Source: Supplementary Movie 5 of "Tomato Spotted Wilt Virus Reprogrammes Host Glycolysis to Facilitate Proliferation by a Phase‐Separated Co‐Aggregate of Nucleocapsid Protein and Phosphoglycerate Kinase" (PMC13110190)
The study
The authors express the viral nucleocapsid (N) protein in Nicotiana benthamiana leaves and study the inclusion bodies it forms in the cytoplasm, the host proteins it interacts with, and small molecules that act on it.

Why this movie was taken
It is part of the basic description of inclusion bodies formed by wild-type N protein fused to YFP (shown in green). The fusion protein was expressed transiently by Agrobacterium infiltration, and living leaf cells were filmed by confocal microscopy 48 h after infiltration. No drug treatment is mentioned for this movie. Green shows where N-YFP is; the paper calls the granules inclusion bodies. There is one panel and one colour. The printed clock (top left, red) runs from 0 to 3 min 6.4 s over 101 frames, so about 1.9 s per frame if evenly spaced. Scale bar 10 µm. Whether each frame is a single focal plane is not stated.

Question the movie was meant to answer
How do N-YFP inclusion bodies behave over a few minutes in living leaf cells, in position, size, shape and number, and what happens when they come near one another?

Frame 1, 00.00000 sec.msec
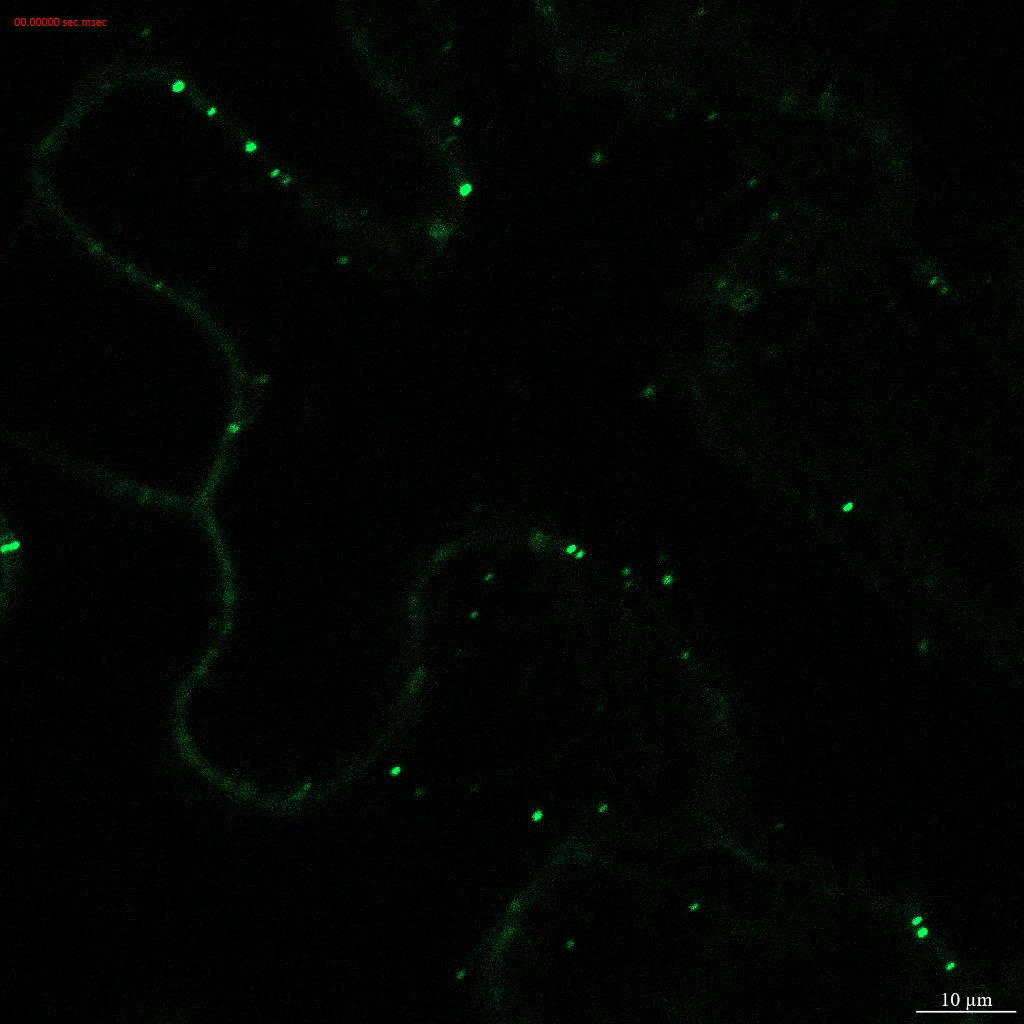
These are probably leaf epidermal pavement cells, judging by their lobed, interlocking outlines. In such cells a large vacuole presses the cytoplasm into a thin layer against the wall, and N-YFP marks that layer as a faint winding band. Tomato spotted wilt virus N normally coats viral RNA and binds to itself. Here it is expressed as a fusion without a mentioned infection, so these bodies probably need no other viral protein, though host RNA and proteins may contribute.

N-YFP is already divided between a dilute cytoplasmic pool and many compact inclusion bodies, from about 1 µm down to the resolution limit. Some sit like beads along the cortical band. Others seem isolated only because the cytoplasm around them is too dim or thin to see. Several lie in close pairs, and at the left edge one bright, elongated body may be two in contact.

In earlier work, TSWV N particles travelled along the actin/ER network, driven by myosin. The movie can test whether these bodies move, and whether contact leads to fusion and rounding, as in liquid-like condensates, or to sticking or parting, as in more solid aggregates. A single frame cannot separate these, nor tell pairs about to merge from chance neighbours.

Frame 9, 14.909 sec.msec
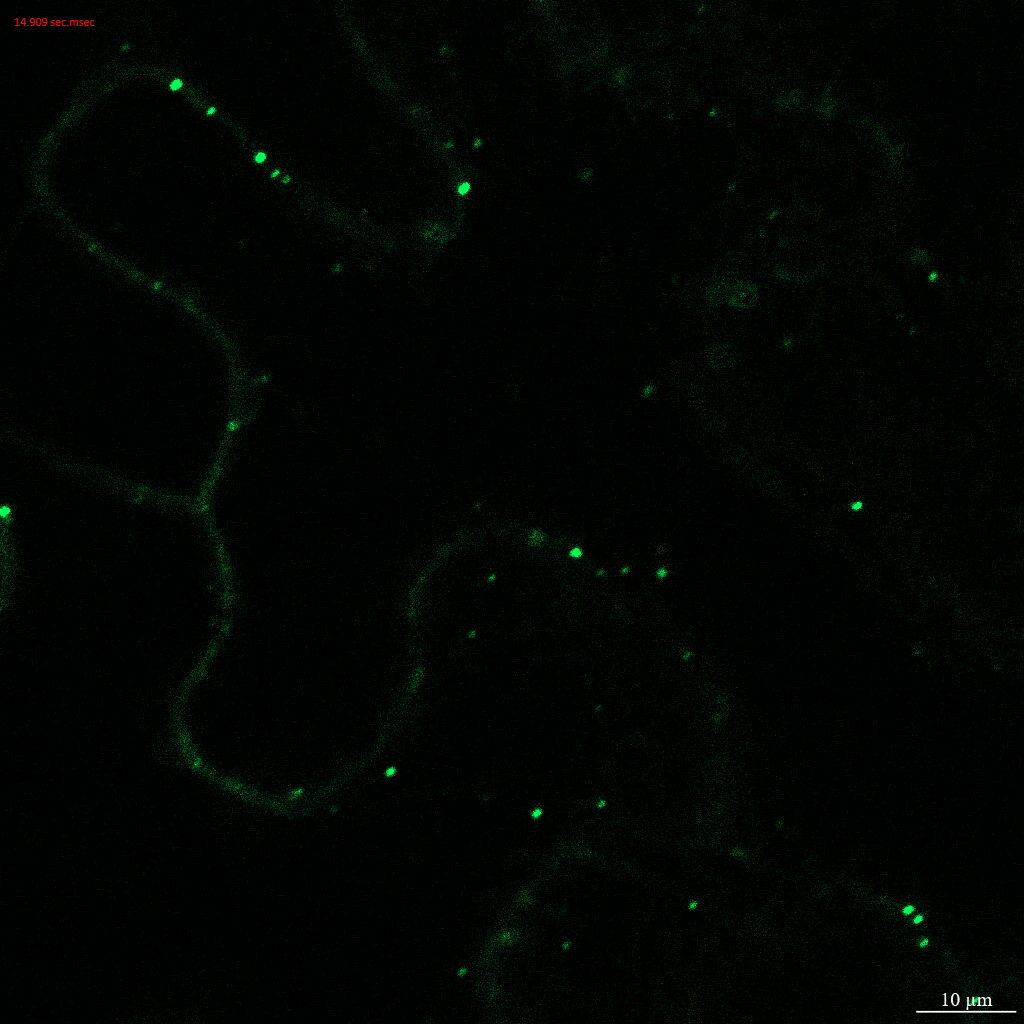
The inclusion bodies move independently along the cortical cytoplasm, so they are not simply carried by drift of the leaf: cell outlines and several neighbouring bodies stay put. In the beaded row along the upper lobe, one large body pauses for several seconds, then moves steadily about 1.4 µm toward a nearly stationary small pair, at roughly 0.15 µm/s. This pause-and-run suggests intermittent coupling to actomyosin or the ER, though local streaming could also do it.

Encounters have mixed outcomes. The close pair on the central lobe becomes one nearly round body, about 1.3 by 1.1 µm, within 6 s, and for the next few seconds it carries about the pair's combined signal, well above that of the larger partner alone. That is a good candidate for fusion, although overlap in depth could look the same. The faint body now nearby is not the missing partner: it was already resolved some 5–6 µm away before the pair merged, and ran almost 3 µm toward it. Near the scale bar, two bodies briefly blend and are then resolved again, while a third draws closer; contact, or mere overlap, need not produce merging. The elongated body at the left edge becomes rounder as it travels, but cropping prevents calling that fusion.

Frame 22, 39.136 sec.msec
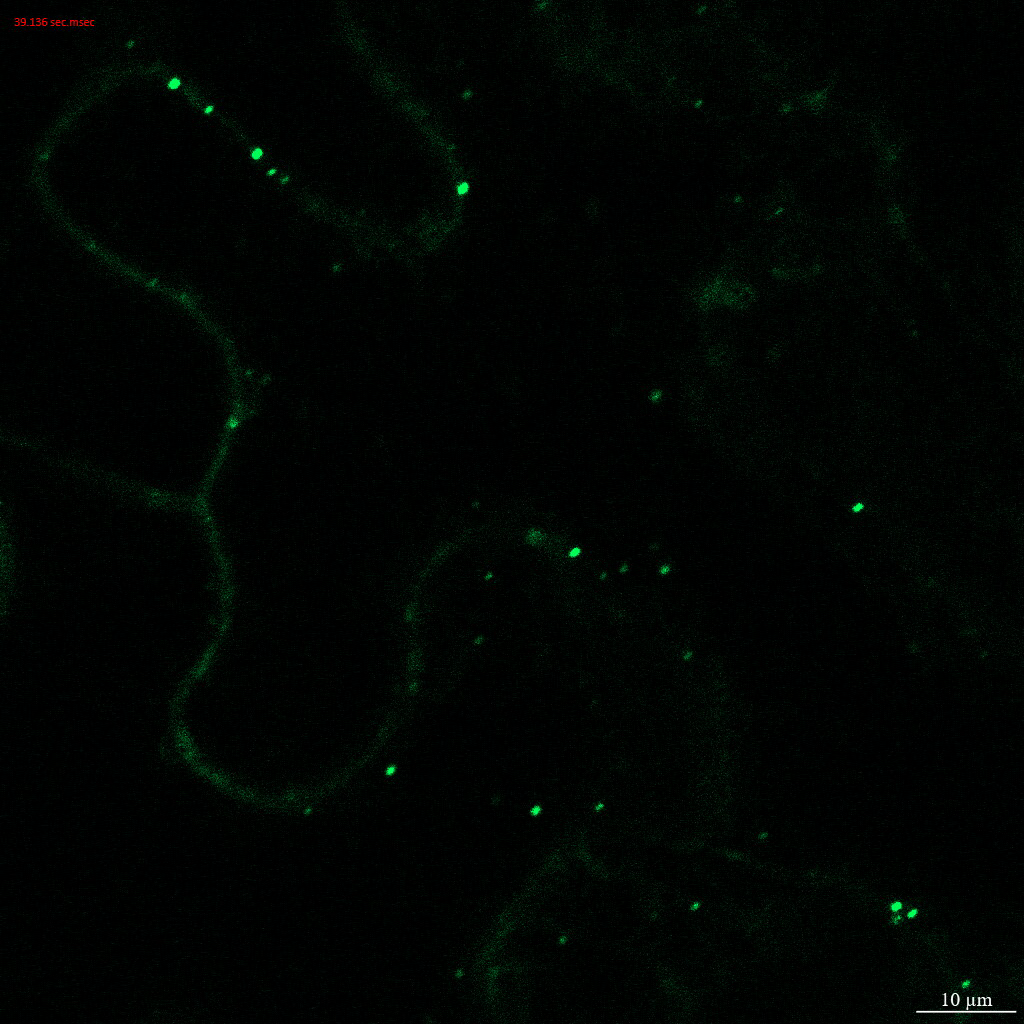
The inclusion bodies are switching between tethered and mobile states, each independently. In the right-hand cell, one body barely moves for about 12 s, then runs roughly 5 µm along the cortex in under 10 s (mean about 0.6 µm/s, fastest step about 1.2 µm/s). It brightens in mid-run and then fades from view, as a body crossing the focal plane would. That is several times faster than the earlier run and fits myosin-driven transport or streaming better than diffusion. The left-edge body slides out of view, so its loss is not dissolution; a spot vanishing from the lower cortical band could likewise have left focus.

Proximity still does not guarantee fusion. In the upper row, the large body has stalled about 2 µm from the small pair, and all three stay separate. Near the scale bar, the trio reshuffles within 1–2 µm yet three bodies remain, one now much dimmer. Material transfer or a focus shift could explain that. The bright central-lobe body, the possible fusion product, stays single and compact, consistent with merging but not proof of it.

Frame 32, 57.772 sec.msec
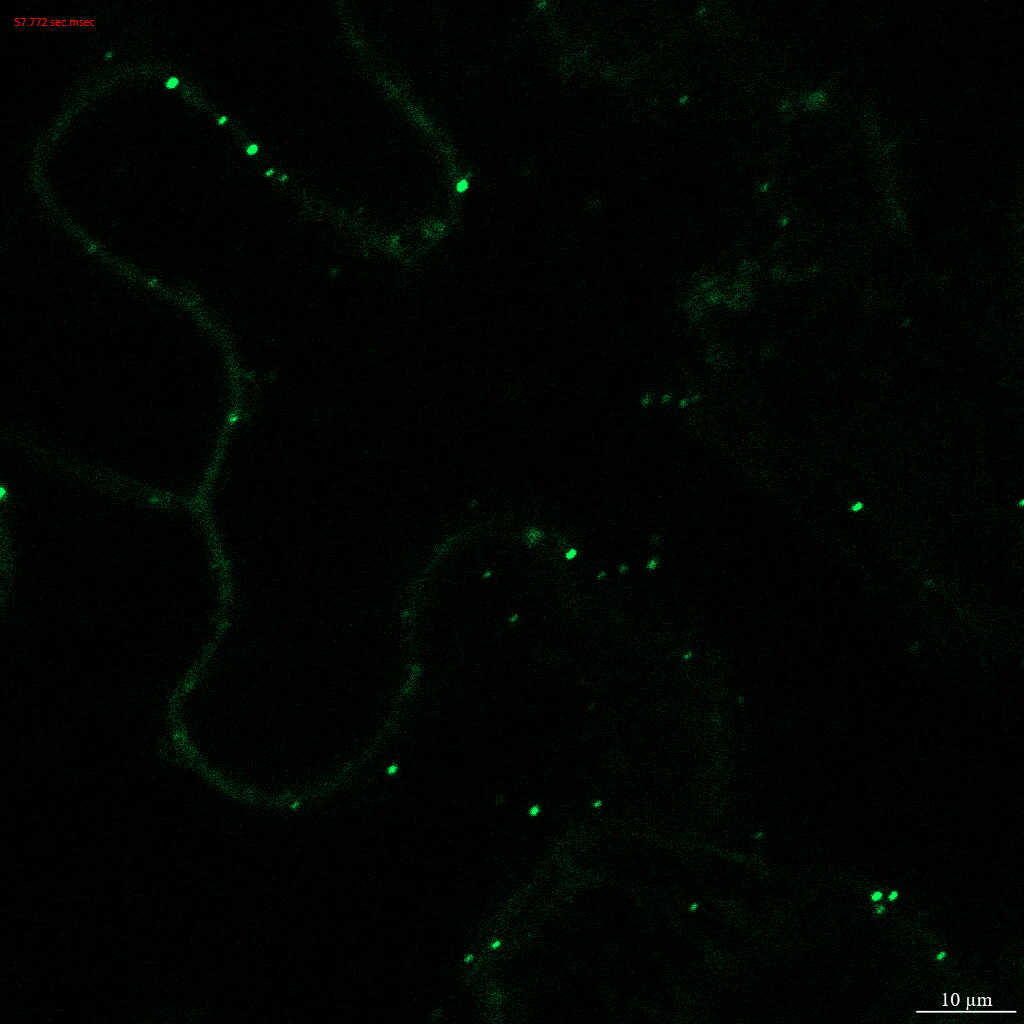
The inclusion bodies keep switching between anchoring and transport, and contact still seems reversible. Near the scale bar, the trio and a trailing fourth body advance the same way along the cortex (about 2 and 4 µm), suggesting a shared track or stream. One bright body first lags about 3.4 µm behind its partner, then closes to 1.6 µm. The dim third body briefly blends with the leading one, yet three are resolved again, so stable fusion did not follow. In the central lobe, a small body waits, runs about 2 µm at roughly 0.6 µm/s, then slows, while bright neighbours stay put.

In the right-hand cell, newcomers file past a parked body. A faint body first appears about 2 µm from it, comes alongside, and is followed by others until a row of four spans about 5 µm, with the resident still in place at one end. Passing traffic, entering focus as it comes, explains this better than dispersal of a cluster or division of the resident. A bright body reappears at the left edge, supporting the earlier view that its loss was not dissolution. The upper-row bodies remain separate.

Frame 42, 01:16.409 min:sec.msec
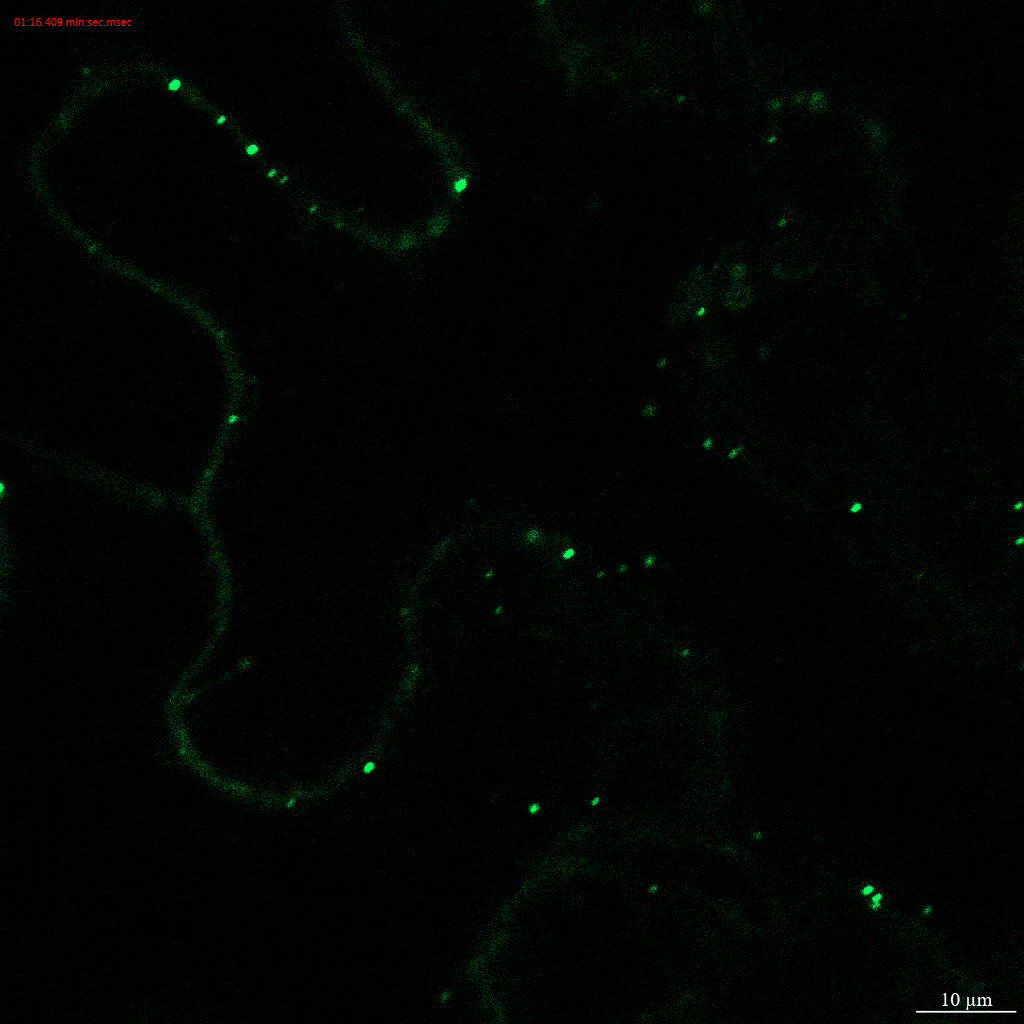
The actin-rich cortical cytoplasm is probably remodelling while it carries the inclusion bodies. A thin strand containing N-YFP now extends about 7 µm inward from the cortical band at the lower-left lobe, with a small spot at its far end. It looks like a transvacuolar strand, a route such cells commonly use for streaming, though it may only have entered focus.

The bright body beside this lobe first creeps about 2 µm to the band, then turns and runs about 2.4 µm along it in under 4 s (0.6 µm/s). This change of course suggests capture by a track or stream. In the right-hand cell, the earlier row disperses as separate bodies along the cortex.

Near the scale bar, the trailing body advances almost 5 µm, then stalls well short of the trio. Within the trio, the dim body and a bright one now touch or overlap but remain distinguishable, so no rapid coalescence is evident. The upper-row pair also stays separate.

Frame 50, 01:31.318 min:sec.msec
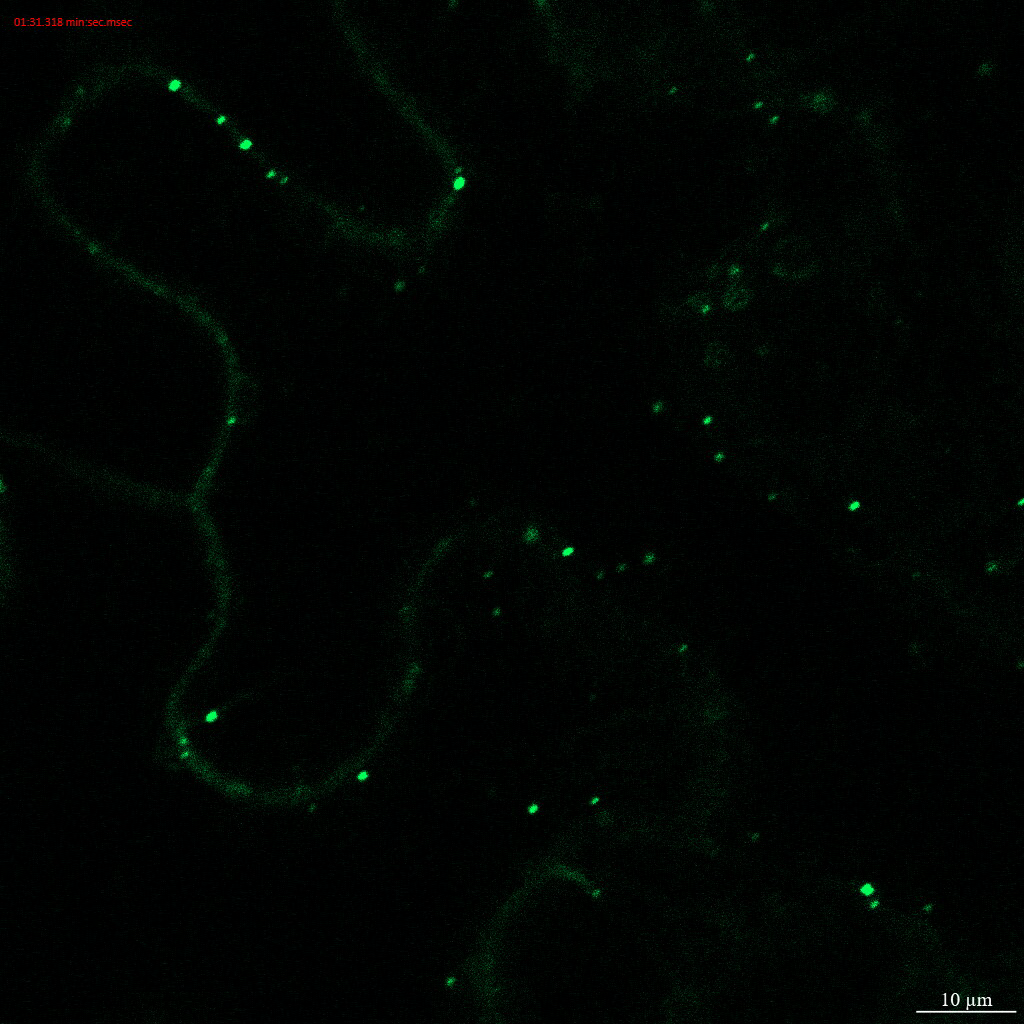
The transvacuolar strand suspected earlier now behaves as a transport route, which supports that reading over a mere focus change. The spot at its far end probably is the body that appears brighter near the wall about 2 s later, roughly 6 µm closer (near 3 µm/s). It slows on entering the cortical band and stops 1–2 µm from a resident spot, remaining separate. A larger, brighter body then takes the same route: it shows at the far end of the strand and, one frame interval later, probably the same body is at the base, about 6.5 µm away (near 3.5 µm/s), before backing about 1.4 µm inward. In the lower cell, two small bodies run in turn along the cytoplasm at about 1–3 µm/s. Such speeds, beside parked neighbours, fit actomyosin-driven streaming with local anchoring.

Near the scale bar, the touching trio becomes two: the bright body and its nearest partner merge into one rounder outline, about 1.4 by 1.25 µm, with close to their combined signal. This is a fusion candidate after prolonged contact, though overlap below resolution remains possible. In the upper row, the large body retreats about 0.8 µm from the pair, so its earlier approach was not a commitment to merge.

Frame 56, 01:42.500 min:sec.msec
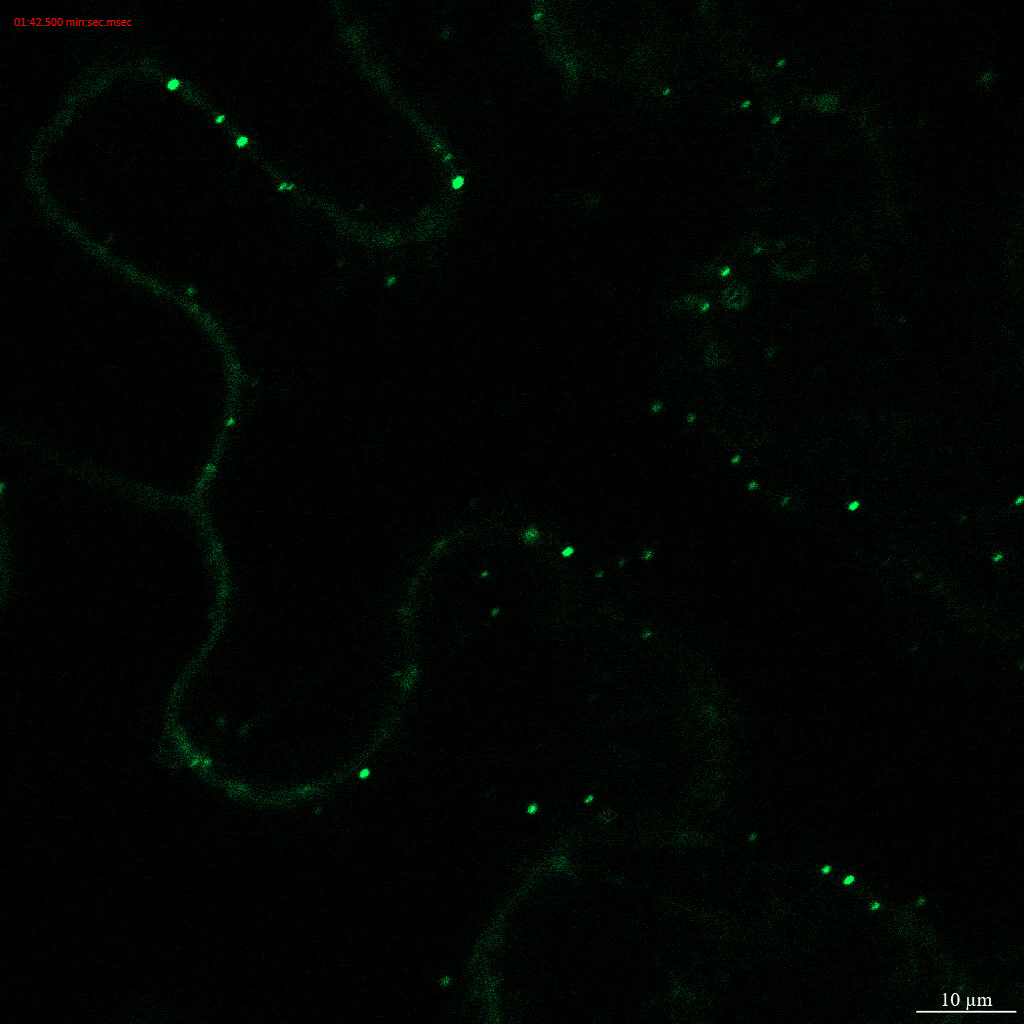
Contact between these inclusion bodies again proves reversible, and the fusion candidate near the scale bar comes apart. The enlarged bright body stays compact for about 6 s, then moves along the cortex, elongates and resolves into two bodies. They separate by about 2 µm within one frame interval of elongating, while a third stays put. The two that emerge are unequal in much the same proportion as the two that met, so most simply two bodies had been touching or overlapping below resolution and were pulled apart by transport. Yet they had shared one nearly round outline for about 9 s, so brief fusion followed by fission cannot be excluded.

In the right-hand cell, one body runs toward another, the two linger about 1.5 µm apart, and they then draw apart along the cortex to roughly 3 µm. Sharing a track evidently does not make them merge.

The bright body at the strand's base dims abruptly between frames, more like leaving focus than dissolving. In the upper row, the small pair has moved away from the large body and closed from about 1.5 to 0.7 µm, making it the next encounter to follow.

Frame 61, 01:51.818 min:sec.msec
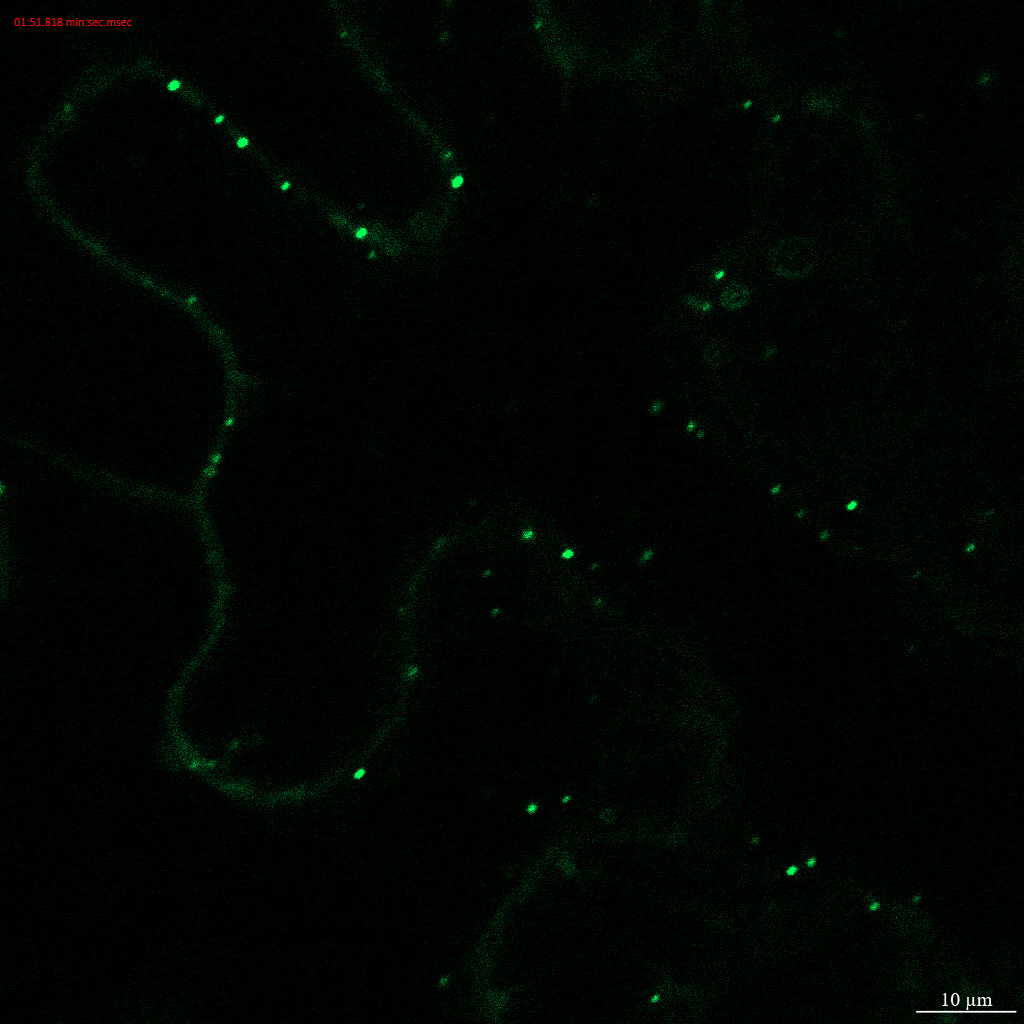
The clearest encounter yet shows inclusion bodies passing each other without merging. Near the scale bar, the bright body waits for about 4 s, then runs nearly 6 µm along the cortex at roughly 0.6–1.4 µm/s. It draws alongside its slower, smaller neighbour, the two nearly touching, and is ahead of it by the next frame. Their unequal brightness helps keep their identities straight. They behave like discrete cargoes with separate coupling to actomyosin or streaming.

In the right-hand cell, three bodies advance the same way by several micrometres; two close to about 1 µm, then spread to 3 µm, while a bright body beside their path stays parked. A body below the upper lobe apparently reaches the cortical band and brightens, probably entering focus rather than gaining N-YFP.

The upper-row pair is the exception: it is elongated for one frame, then one compact body that stays single for about 7 s. It carries about the pair's combined signal, roughly a third more than the larger partner alone, so the smaller one did not simply leave. Fusion is the likely reading, though tight overlap, which earlier candidates showed, remains an alternative.

